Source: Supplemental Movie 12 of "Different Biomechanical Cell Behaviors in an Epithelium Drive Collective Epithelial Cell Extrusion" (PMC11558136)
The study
The authors put two epithelial cell types together in culture, MCF-10A (human mammary, wild type) and MDCKII (dog kidney) with doxycycline-inducible overexpression of the polarity protein aPKCi fused to GFP, and study how differences in their mechanics affect tissue organisation.

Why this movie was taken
It is the collision assay, meant to give a better controlled interface than randomly mixed cultures. The two cell types were seeded in two separate reservoirs connected by micro-contact-printed fibronectin lines of different widths. A PDMS block across the middle of the lines kept them apart and was then lifted off; filming starts a few hours later. Phase contrast only, so GFP is not shown. The available text does not say which cell type is on which side. The printed clock runs from 0 h to 66 h over 296 frames; the caption gives one frame every 10 min, which does not match this exactly. Scale bar 200 µm.

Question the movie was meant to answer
How do the two cell populations move along the lines, and what happens if and where they meet?

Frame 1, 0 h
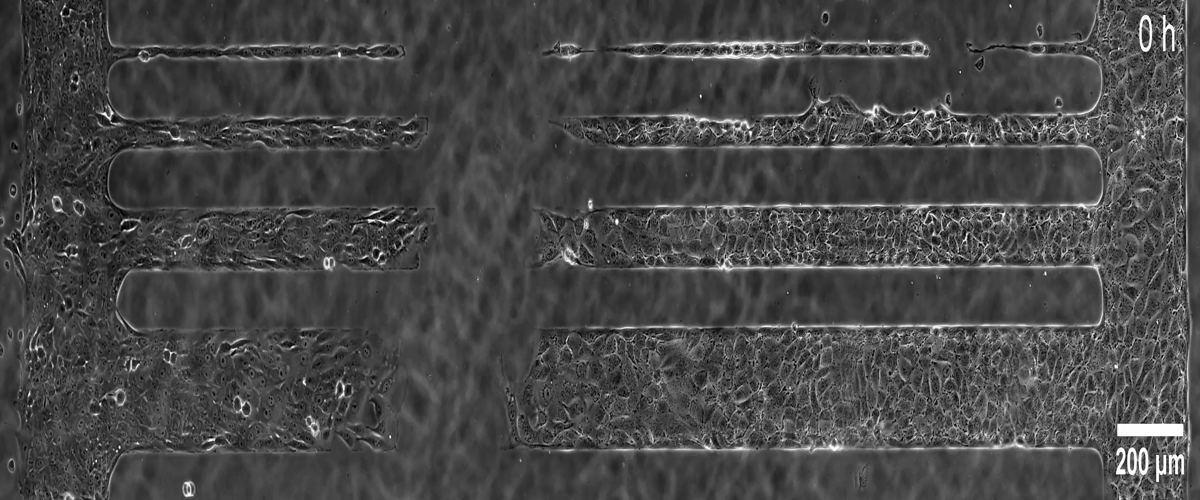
Two epithelial sheets face each other across empty fibronectin, each about to migrate into space the PDMS block had kept closed. Cells grip the printed fibronectin through integrins, and the surface between the lines holds almost none, so movement is largely confined to one axis. In epithelia generally, a free edge prompts front cells to extend lamellipodia and pull, while cadherin junctions transmit force to followers and division adds cells behind. When two fronts meet they may stop, or the sheet with greater traction, pressure or cohesion may displace the other; the different line widths test whether confinement changes this.

At 0 h the fronts are still roughly 300–420 µm apart, widest on the narrowest line, and no contact exists on any line. The left population is spindle-shaped, aligned along the lines and loosely packed near its front, with scattered rounded cells, some in pairs, that are probably dividing. The right population forms a tight cobblestone with sharply outlined borders on the lines, but larger, flatter cells in its reservoir, so density varies within one sheet. In the study's mixed cultures the cells given as the MDCKII minority make granular, tightly bordered clusters, and the MCF-10A around them are flatter and stretch into spindles. That makes MCF-10A on the left and MDCKII on the right likely, though phase contrast alone cannot prove it. The right sheet is interrupted on the narrowest line, where cells form nearly single file, and bulges past the edge of the next.

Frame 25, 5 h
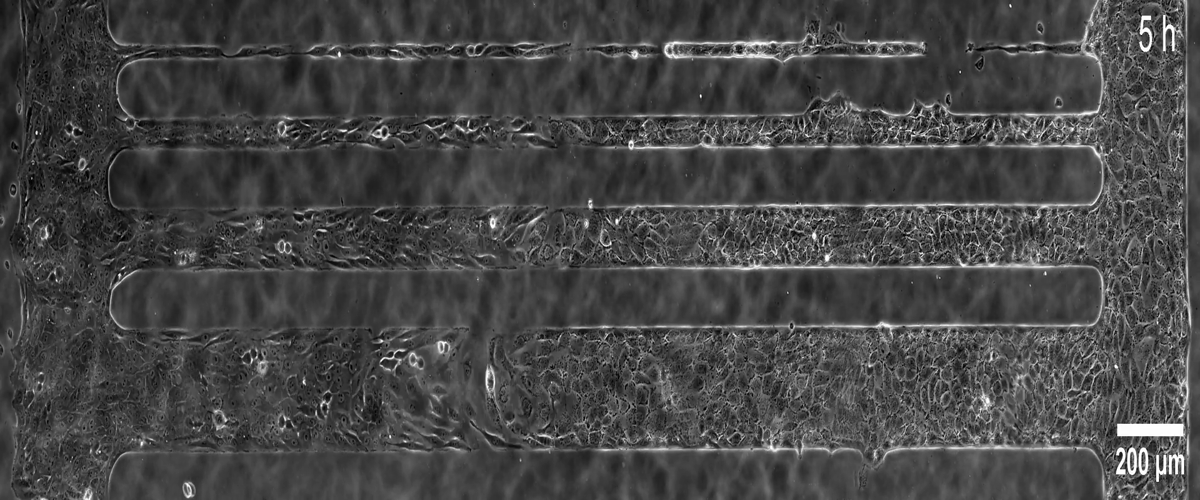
Both sheets are released to migrate, but closing the gap is mostly the work of the left, spindle-shaped population. Its front gains roughly 350–400 µm on the second-narrowest line, while the opposing cobblestone front barely moves there and creeps only tens of micrometres on the widest. The left cells probably combine strong lamellipodial traction with loose junctions, whereas the cobblestone cells are probably held back by cohesion; on the widest line their edge is smooth, with elongated cells lying along it.

Contact comes first on the second-widest line, at about 2–3 h, through leading cells reaching ahead. The second-narrowest closes by about 5 h, and the widest is joined only along its lower margin. On the narrowest, thin cells seem to touch at about 2 h, then separate, and the compact cobblestone block has shortened. Rounded pairs on the left appear and flatten within an hour or so, supporting division. It is too early to see displacement at the wider interfaces.

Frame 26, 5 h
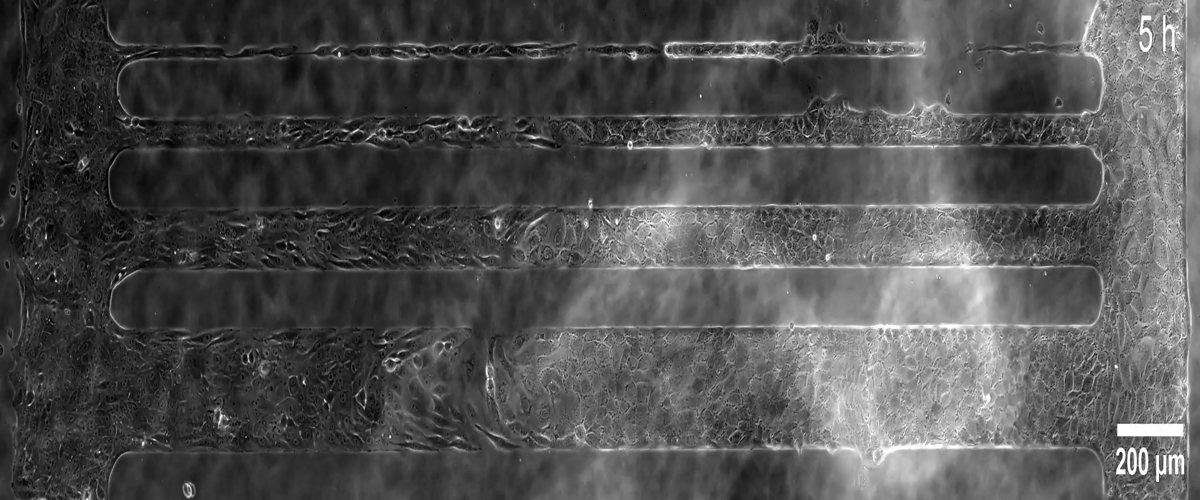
Little changes over this interval, which is less than one step of the hour clock. The two sheets keep their positions: the cobblestone cells stay packed with the same neighbours, and the interfaces on the two middle lines have not visibly shifted. First contact has therefore not led to quick displacement of either population. The hazy brightening over the cobblestone sheet also covers cell-free surface, so it is optical and not a change in cell height or density.

On the widest line, spindle cells still reach toward the smooth cobblestone edge, with a narrow cell-free cleft left between them above the joined lower margin. On the narrowest line, the compact block keeps its length and remains separated from the cells behind it.

Several rounded cells in the spindle population have flattened back among their neighbours, probably as they finish division and respread, while others remain round. Such divisions could supply cells behind the front, but this interval is too short to show that they push it.

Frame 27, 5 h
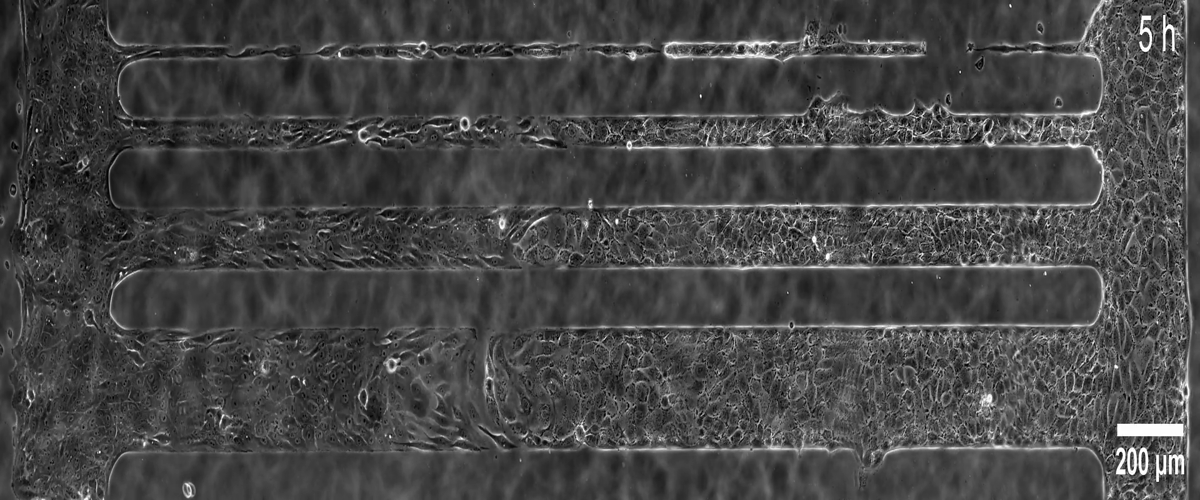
Both sheets hold their positions over this interval, still within the same clock hour. Contact continues to produce a standing boundary, not quick displacement: the interfaces on the two middle lines show no clear advance, and the narrow cleft on the widest line persists beside the smooth cobblestone edge. On the narrowest line, the compact block keeps its length and its gap.

The haze has cleared, leaving a continuous cobblestone sheet with sharply outlined, tightly apposed cells, which confirms that the earlier brightening was optical. A small group of these cells still bulges past the lower margin of the widest line, and a bright body in the sheet now looks like a cluster of fragments, possibly a dying cell being extruded.

The spindle population keeps turning over cell shapes. A rounded pair on the widest line has flattened, while cells on the second-narrowest line are newly or still round, probably in mitosis.

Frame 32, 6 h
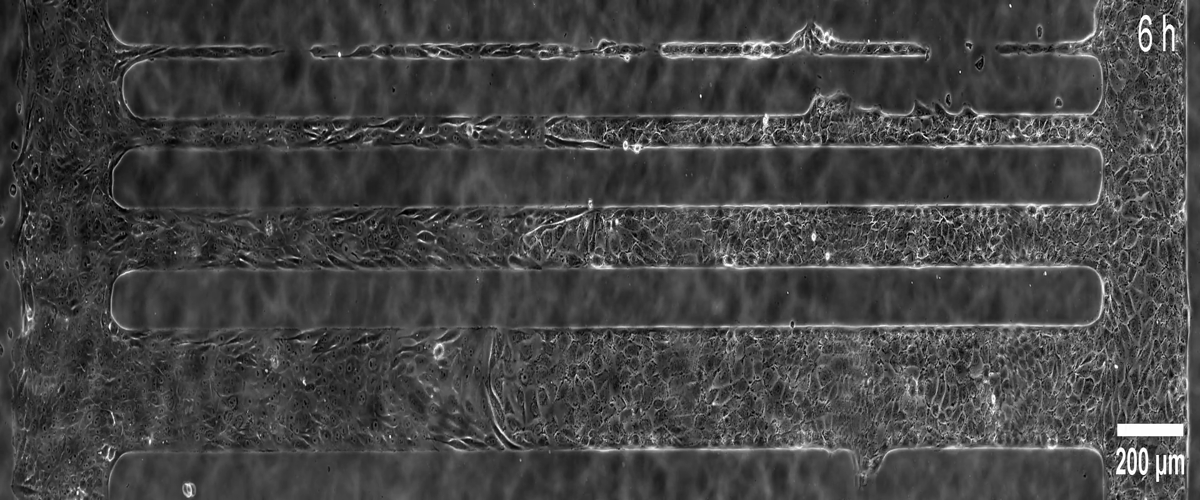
The spindle population is now pressing against the cobblestone sheet instead of only reaching toward it. On the widest line its cells have spread across most of the remaining cleft, and long, curved cells lie along the boundary, across the direction of migration. Some of these were already stretched along the free cobblestone edge before contact, so tension along that edge probably set their direction; others, at the lower margin, come from the spindle side and have turned sideways, probably because a cohesive neighbour blocks them. The boundary on the second-widest line has stretched, oblique cells and seems to have shifted toward the cobblestone side by several tens of micrometres, the first hint of displacement but too small to be sure of.

On the narrowest line, the spindle chain breaks near its reservoir, leaving a gap of about 80 µm, as expected if moving cells pull apart when few junctions link them. The compact cobblestone block keeps its length, with a more prominent bulge off the line.

The possible dying cell in the cobblestone sheet has shrunk to small remnants, with no lasting hole around it.

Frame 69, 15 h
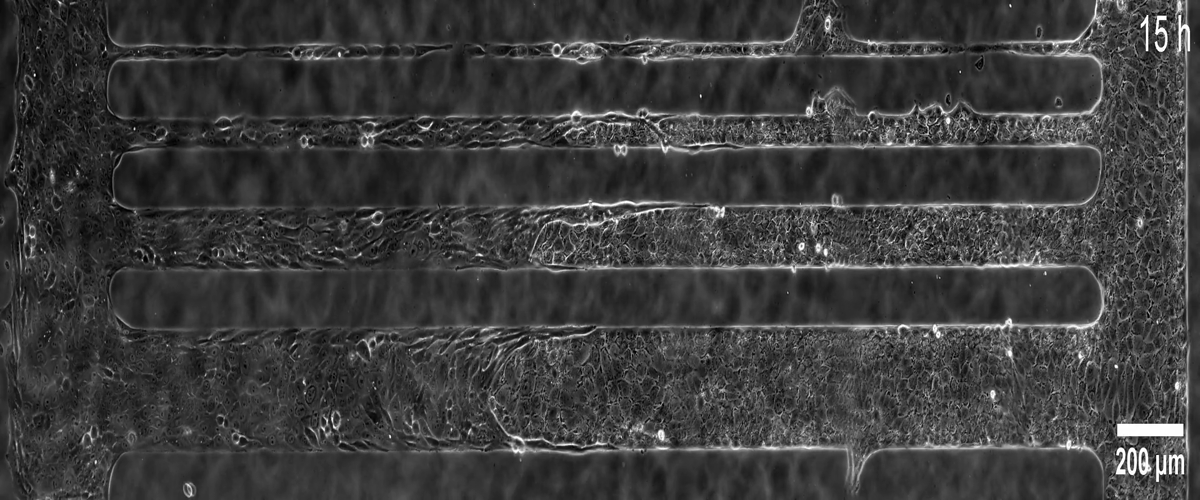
The spindle population stops pressing evenly and slips around the cobblestone sheet, sending streams of elongated cells forward along the line margins. On the three wider lines these reach roughly 300–550 µm past the central boundary, while that boundary stays within tens of micrometres, so the hint of uniform displacement at 6 h is not borne out. On the second-narrowest line, a spindle strand also crosses behind the leading cobblestone cells from about 13 h, and by 15 h it sets apart an island roughly 280 µm long. The cobblestone core, held together by cohesion, probably resists being pushed, and migrating cells take the path along the edge, where they align; differential interfacial tension could also favour such wrapping. Phase contrast cannot exclude some crawling over or under.

On the narrowest line, the spindle chain meets the compact block by about 8 h while its rear gap widens to about 230 µm at 9 h. Cells following from the reservoir refill it by about 13 h, and cobblestone cells likewise close the gap behind the block. Below the widest line, the early cobblestone bulge has pulled back by about 12 h, and a thin multicellular cord then extends over the bare surface.

Rounded pairs become more frequent in the spindle population up to about 15 h, consistent with active division, and the cobblestone cells look smaller and denser, probably also through proliferation.

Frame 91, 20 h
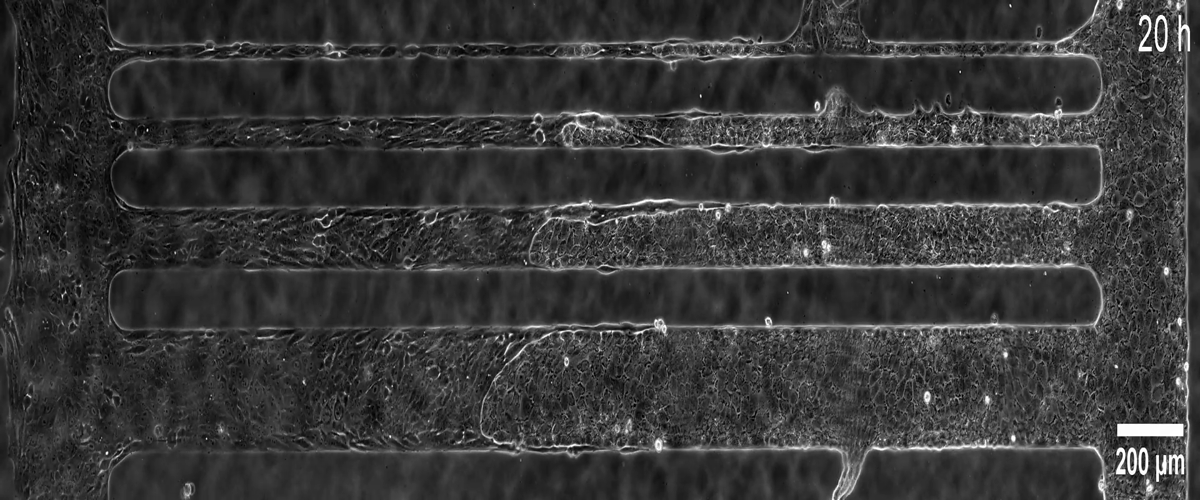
The cobblestone sheet is rounding up against the spindle cells, and the front between them is now a smooth cap, not a ragged line. On the widest line the cap is convex toward the spindle population and has crept roughly 25 µm into it, so the pushing hinted at earlier may be slightly reversed; on the second-widest line the front hardly moves. Such smoothing and segregation would fit high actomyosin tension along the contact between cell types, or cobblestone pressure from cohesion and crowding. The brighter edge may mark a height step.

The spindle cells keep gaining ground along the margins: the upper stream on the widest line advances about 200 µm, and its counterpart on the second-widest about 120 µm, as a thin strand. So spindle cells still travel forward along the edge while the front beside them stands still or is pushed back. On the second-narrowest, the cobblestone island shortens from about 280 to 235 µm; the spindle strand behind it has thinned, and the two cobblestone parts may touch again in places.

On the narrowest, the spindle chain breaks again around 16 h and rejoins by about 20 h, supporting weak junctions. Rounded spindle cells become fewer than at 15 h, perhaps because division slows as they crowd.

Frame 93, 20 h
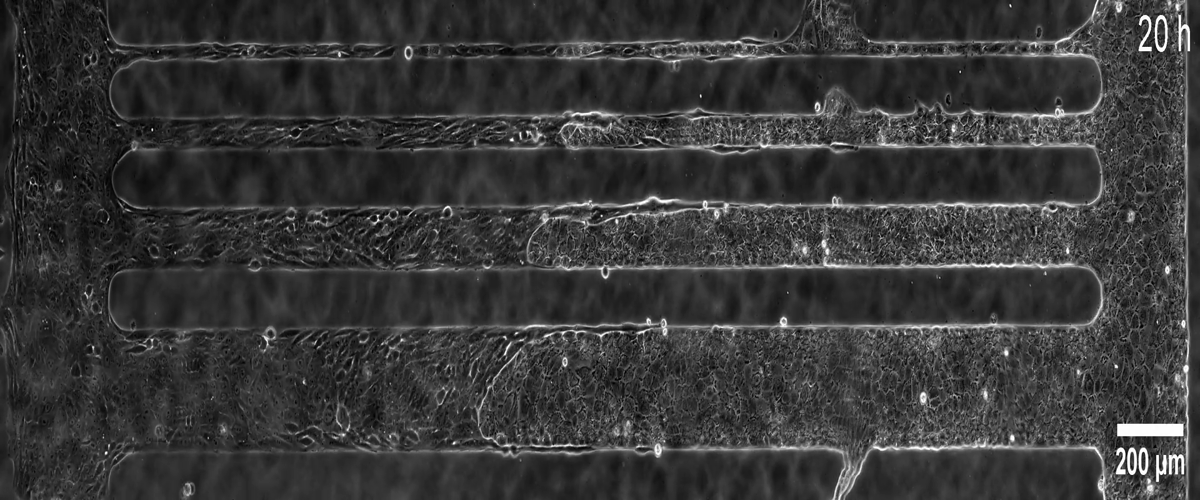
The boundary between the two populations is holding its shape over this interval, which lies within one clock hour. The cobblestone caps on the two widest lines stay within several micrometres of where they were, so any creep into the spindle cells is too slow to register here. The brief brightening over the cobblestone reservoir is again optical.

Activity is mostly among the spindle cells. Several have newly rounded up on the second-widest and widest lines, probably for mitosis, which weakens my earlier suggestion that division was slowing with crowding. On the narrowest line, a cell in the spindle chain rounds up and a gap of tens of micrometres opens beside it. In nearly single file, one cell that loosens its grip to divide, or to die, could be enough to interrupt the chain.

On the second-narrowest line, rounded cells just ahead of the cobblestone island give way to small bright bodies, possibly a blebbing or dying cell.

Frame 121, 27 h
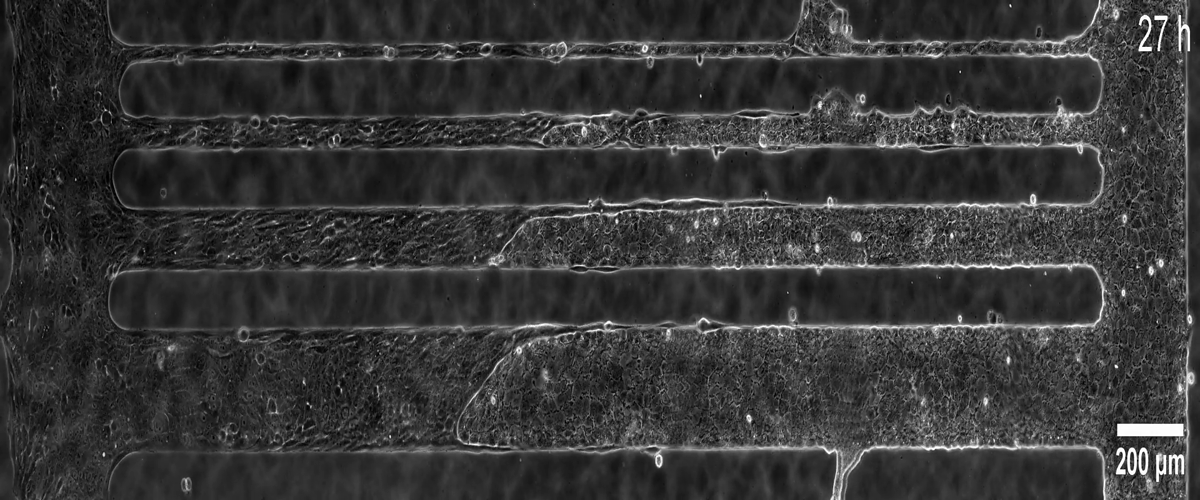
The cobblestone sheet is now gaining ground against the spindle cells, mostly along one side of each wide line. On the two widest lines its leading point moves roughly 70–95 µm along the lower margin. At the upper end the boundary barely shifts on the widest line and follows by about 50 µm on the second-widest, so the rounded cap becomes a long slant, largely set by 25 h. The second-widest front, which had hardly moved before, now takes part.

The upper margins still carry spindle streams, and these keep creeping the other way, by roughly 150–200 µm on both wide lines, so the populations slide past each other in opposite directions. Crowding pressure in the cobblestone sheet could drive its advance, or spindle cells could be yielding; when sheets of one cell type collide, the denser sheet displaces the less dense one (PMC9276766), but that result need not hold between two cell types. The boundary stays smooth, consistent with interfacial tension.

On the second-narrowest line, spindle cells still separate the island, which has shifted toward the spindle side. On the narrowest, the chain has closed up and elongated cells probably run past the former block, now hard to distinguish. Rounded clusters on the widest line thin out after about 23 h.

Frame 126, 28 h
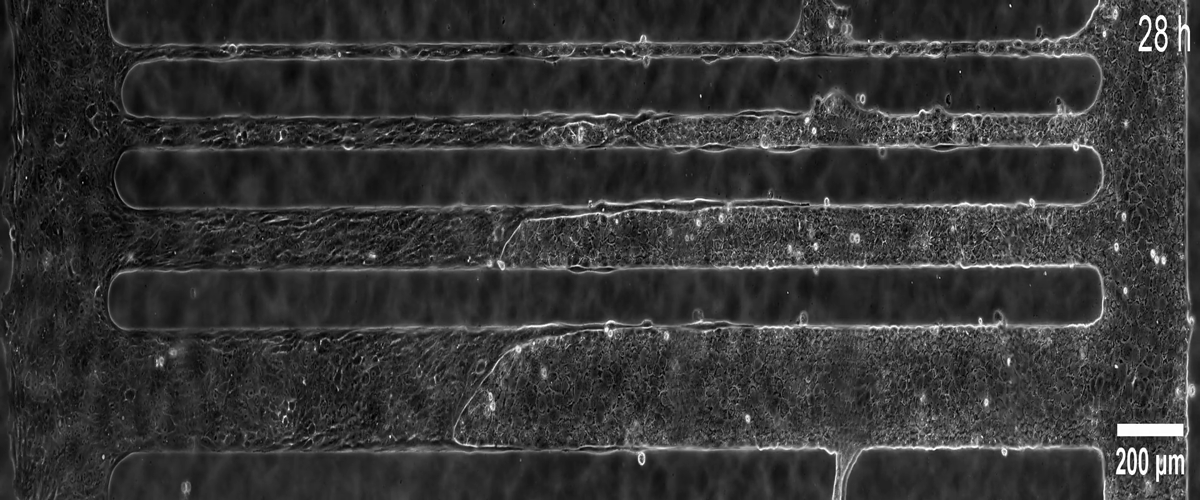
The two populations are holding a near-static boundary, so the burst that tilted it earlier has slowed sharply. On the widest line the cobblestone sheet's leading point gains at most about 15 µm; on the second-widest its lower tip does not advance and the boundary there looks slightly steeper. Cobblestone pressure and spindle-cell resistance may be close to balanced, though an hour is short.

The spindle strand along the second-widest line's upper margin creeps perhaps a few tens of micrometres farther, keeping its slit-like separation from the cobblestone cells. Small cell bulges over the non-adhesive surface flatten back to the margins, as expected without fibronectin to grip.

Near the widest front, a rounded cobblestone cell becomes irregular, either dividing or dying. A rounded pair on the second-widest line stays unchanged throughout, so it may be extruded or loosely attached cells and not fresh daughters, a caution against counting every pair as division.

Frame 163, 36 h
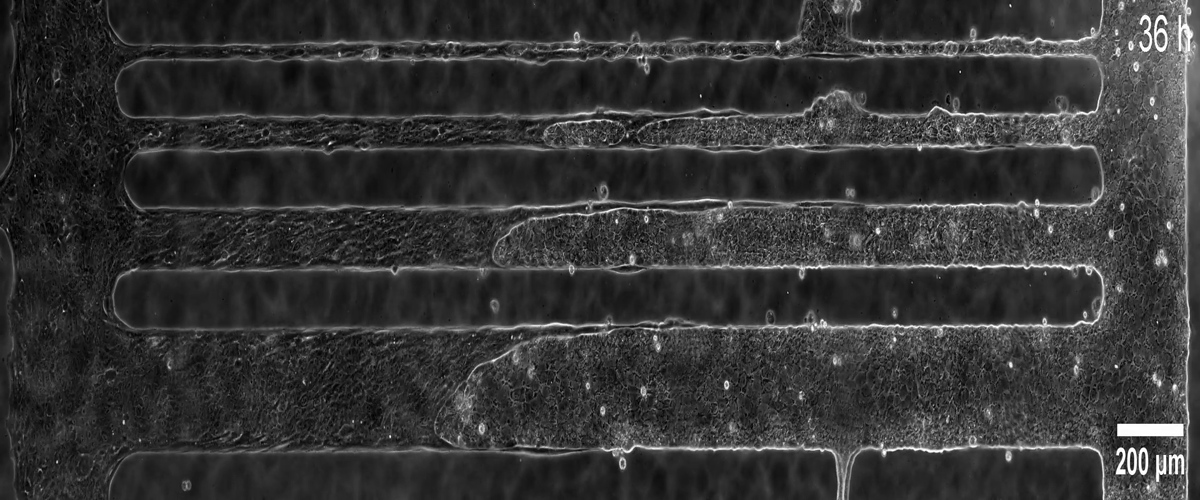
The cobblestone sheet is rounding its fronts again while gaining little ground. On the widest line it creeps roughly 50 µm into the spindle cells over eight hours, slowly and without a burst. On the second-widest its slanted tip becomes a blunt cap, with spindle cells apparently beside it at the lower margin. Such relaxation toward smooth, curved outlines again fits tension along the contact plus cobblestone cohesion. The island on the second-narrowest also gains a sharp, smooth outline, mostly by 30 h, and remains separate.

The spindle streams now diverge. The thin upper strand on the second-widest line lengthens by perhaps 100–150 µm, whereas the one on the widest retracts by a similar distance or more, mostly before 32 h. Single-file strands are probably held by few junctions and compete with cobblestone cells for the margin, so forward slipping is reversible.

Near the widest front, the irregular body becomes a lasting bright cluster, favouring death or extrusion over division. The persistent rounded pair on the second-widest line blurs, as expected if it sits above the sheet.

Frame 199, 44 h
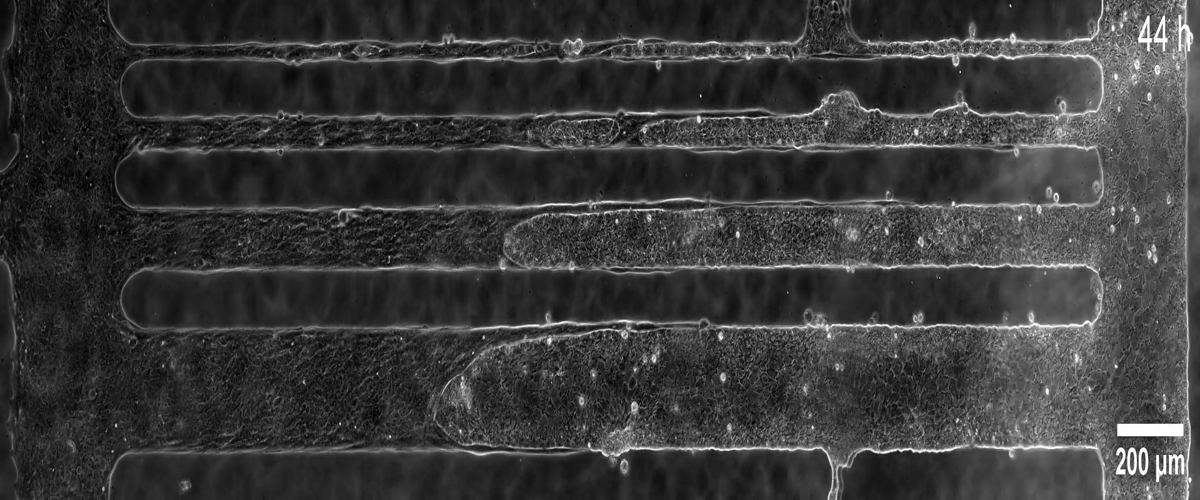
The two populations now hold a near-stalemate while the cobblestone sheet reshapes its contact with the spindle cells. On the widest line its leading point gains no more than about 10 µm, but moves away from the lower margin toward mid-line as the upper shoulder fills out and spindle cells apparently occupy the lower corner. The slant becomes a more symmetric, bullet-shaped cap. On the second-widest line the cap also rounds and withdraws about 30 µm, mostly by 40 h, so the slow cobblestone creep is not universal. Rounding without net advance favours interfacial tension and cohesion over crowding pressure alone.

The island on the second-narrowest line stays intact: its leading end holds its place while its rear end draws in by about 20 µm, so spindle cells have not dispersed it and it has hardly migrated. Cobblestone cells remain densely packed on the lines but large and flat in their reservoir; this density difference is not relaxing. The cellular cord below the widest line becomes a little thinner, probably under contractile tension, while its base stays anchored in the sheet.

